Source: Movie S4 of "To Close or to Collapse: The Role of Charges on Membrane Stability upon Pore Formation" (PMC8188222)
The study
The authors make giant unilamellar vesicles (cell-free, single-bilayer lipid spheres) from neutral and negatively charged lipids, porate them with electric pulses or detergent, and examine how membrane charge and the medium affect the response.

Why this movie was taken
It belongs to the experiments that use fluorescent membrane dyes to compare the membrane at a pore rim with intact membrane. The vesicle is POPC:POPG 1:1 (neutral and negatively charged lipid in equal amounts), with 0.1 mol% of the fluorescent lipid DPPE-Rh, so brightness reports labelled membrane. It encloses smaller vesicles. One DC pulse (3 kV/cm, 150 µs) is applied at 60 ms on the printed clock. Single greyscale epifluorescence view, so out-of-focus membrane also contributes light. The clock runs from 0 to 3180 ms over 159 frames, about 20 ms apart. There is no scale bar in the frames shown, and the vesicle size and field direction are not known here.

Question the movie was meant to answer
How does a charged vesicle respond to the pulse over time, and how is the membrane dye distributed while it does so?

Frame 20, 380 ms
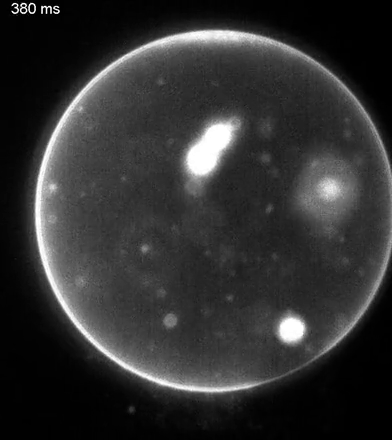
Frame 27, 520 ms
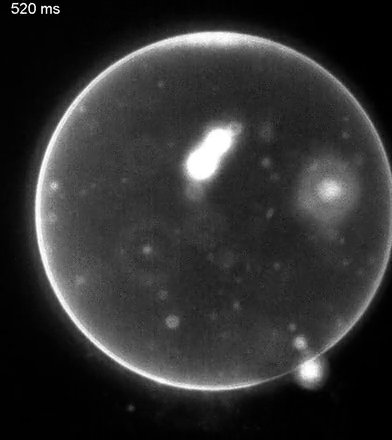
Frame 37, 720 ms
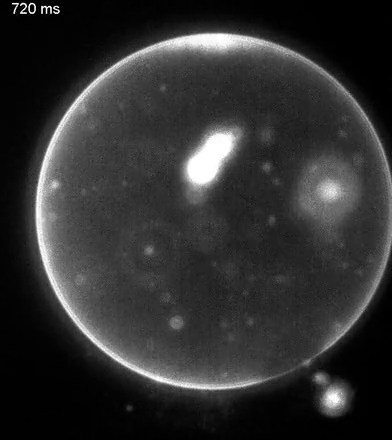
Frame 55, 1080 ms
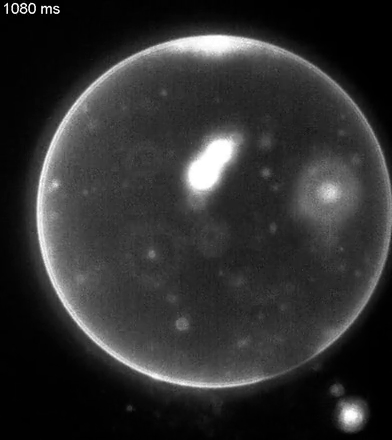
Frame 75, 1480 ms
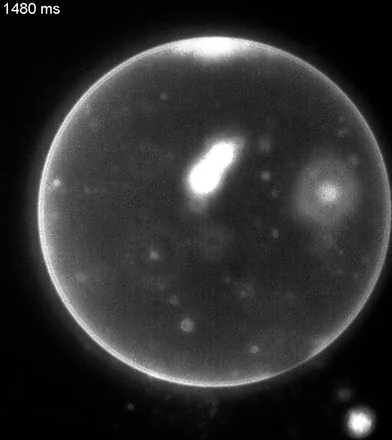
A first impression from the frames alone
The cap may drive the long leak rather than passively collect spare membrane. Seen in the notes' measurements: the vesicle loses about 8% of its volume and nearly 6% of its apparent area over about 2 s; the cap grows through most of this, has almost stopped by about 1.9 s, and the pore disappears later, at about 2.1-2.2 s. Known: bilayers usually rupture at only a few percent area strain, and stretch-driven outflow should stop once the strain relaxes. Slack folds alone would remove tension, not supply it. Inference: something keeps pulling bilayer out of the sphere. Folding, adhesion or inward tubulation at the cap, favoured by spontaneous curvature from an asymmetric charged bilayer, could sustain the tension that holds the pore open and pumps the lumen out. The order (cap stops, then pore closes) fits this, but the growth estimate is coarse because the cap saturates. Alternatives are tension left by the pulse plus unseen area loss, or a pore larger than its profile with slow viscous drainage.

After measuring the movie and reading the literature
Leaking vesicle hides more membrane than its pore
In the one vesicle filmed, a charged lipid sphere leaking through a pore for two seconds lost about four times more surface than the visible pore covered, so membrane was hidden somewhere while a bright cap grew at one pole; whether the cap holds most of it, or pulls it, was not tested.

The tests that would show whether the cap drives the leak (ablating or pulling it, changing curvature, unsaturated imaging) cannot be run on these files. What follows is a measurement on one vesicle plus inference.

The first reader's description holds. A charged vesicle opens a pore low on its right side, loses an inner vesicle, and stays open about two seconds. Its radius falls from 178.6 to 172.65 px, a loss of 5.6-6.7% of area and 8.2-9.8% of volume depending on the start frame. The gap closes near 2.1 s and the cap brightens until about 1.7 s. That order is weak evidence because the cap is clipped.

The useful number is the area budget, in 1 of 1 vesicle. The visible pore covers 0.8-1.6% of the sphere, so its closing explains about a quarter of the loss. In standard outflow theory the pumping work is 3.9-5.3 times what the shrinking rim can pay. This supports the reader's point that membrane is being taken up. It needs no extra pressure: early and mid flow fit an effective edge tension of about 8-16 pN, below the 23 pN reported for this composition.

Where the membrane goes is not settled. Of seven rim features, five shift towards the cap, one is flat and one moves away. They were picked after an automatic run in which several noisier tracks moved the other way, some by the amount a sink at the pore side predicts. Features near the cap moved much less than a pure cap sink requires. The cap's measured gain is about 1.5% of the vesicle signal, a lower bound.

None of five other movies repeats the case. Neutral POPC in agarose has a bright region away from its pore from the pulse onward, so charge is not needed for one; relative to the rest of the rim it does not fade, so I cannot call it a returning reserve. A detergent-treated vesicle shrinks with no cap, which meets one of the reader's refuting conditions, although detergent itself removes membrane. S1-S3 burst.

The paper already describes partial bursting, with membrane turned into tubes at the pore, shrinkage and slowed closure, and suggests spontaneous curvature. Fig. S4C crops out the cap. A later paper has curvature control pore opening and shrinkage. What is left is the budget and a growing cap away from the pore in one vesicle. That the cap sets the leak's length stands at about 0.2.

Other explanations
1. Cap passively collects slack from the pulse and membrane flow (0.4). For: about half the cap is present by frame 20, as the shape relaxes; S5 shows a bright region in a neutral membrane at the pulse, so charge is not required. Against: in S4 it keeps growing during the leak and does not reverse after closure. S5 does not show that the region gives membrane back: east brightness falls 251 to 223, but the south rim falls 168 to 132, so the east/south ratio rises from about 1.5 to 1.7; fading cannot be separated from bleaching or focus.
2. Tubes or debris at the pore side, as the paper describes (0.3). For: debris below the vesicle, bright shoulder by the pore, Fig. S2, the noisy a check tracks. Against: the 7 cleaner features. The prediction assumed a pole-to-pole axis although the pore lies about 28 deg off the pole.
3. Pore larger than its profile (0.1): needs about a 54 deg arc; an off-plane pore should leave the focal plane before the leak ends, whereas gap closure and the end of shrinkage roughly coincide.
4. Stretch left by the pulse: too small (inference).
5. Focus or bleaching: explains about 0.6 px of R, not 6 px.

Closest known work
Nearest: PMC8188222 (source; most relevant passages and figures opened). Same: partial bursting, membrane consumption, shrinkage, slow closure, curvature idea. Left as new: the area budget for this one vesicle and a growing cap away from the pore.
PMC11481189 (passages opened): spontaneous curvature controls pore opening and shrinkage rate; tubes or curls at the rim; full explosion.
PMC10919074 (passages opened): charge asymmetry lowers edge tension and may act through spontaneous curvature.
PMC6081385 (abstract only): inward tubes and leaflet asymmetry in electroformed charged GUVs.
Leads from memory, not opened or found: membrane loss of electropulsed vesicles, transient-pore cascades, laser-tweezer expulsion of inner vesicles (searches 26, 29, 31, 32).

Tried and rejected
Cap area as a clock: saturates. Spot tracking inside the vesicle: membrane and lumenal objects cannot be separated. First rim tracker: 5 of 8 features towards the cap; the 3 others gave -1.60, -5.51 and +5.63 deg, all away from the cap, judged to be tracking jumps. Automatic seeds: mixed directions; many fail the closed loop; its summary error was cut off in the output and never read. Same feature, different bands: the one near 167 deg gives 3.31 towards the cap in one band (residual 1.15) and about zero in the other. Total-fluorescence balance: falls 12% while area falls under 7%, so bleaching or focus intrudes. Late outflow edge tension is 10-33 pN by threshold at 55 um, so it is not used. S9 size: equivalent diameter 303 to about 192 px by a threshold that also follows bleaching; it failed in the last sample, and pore-open time was not measured. S5 outline: it caves in by eye where the pore closed, so my earlier note of little outline change was wrong and is withdrawn.

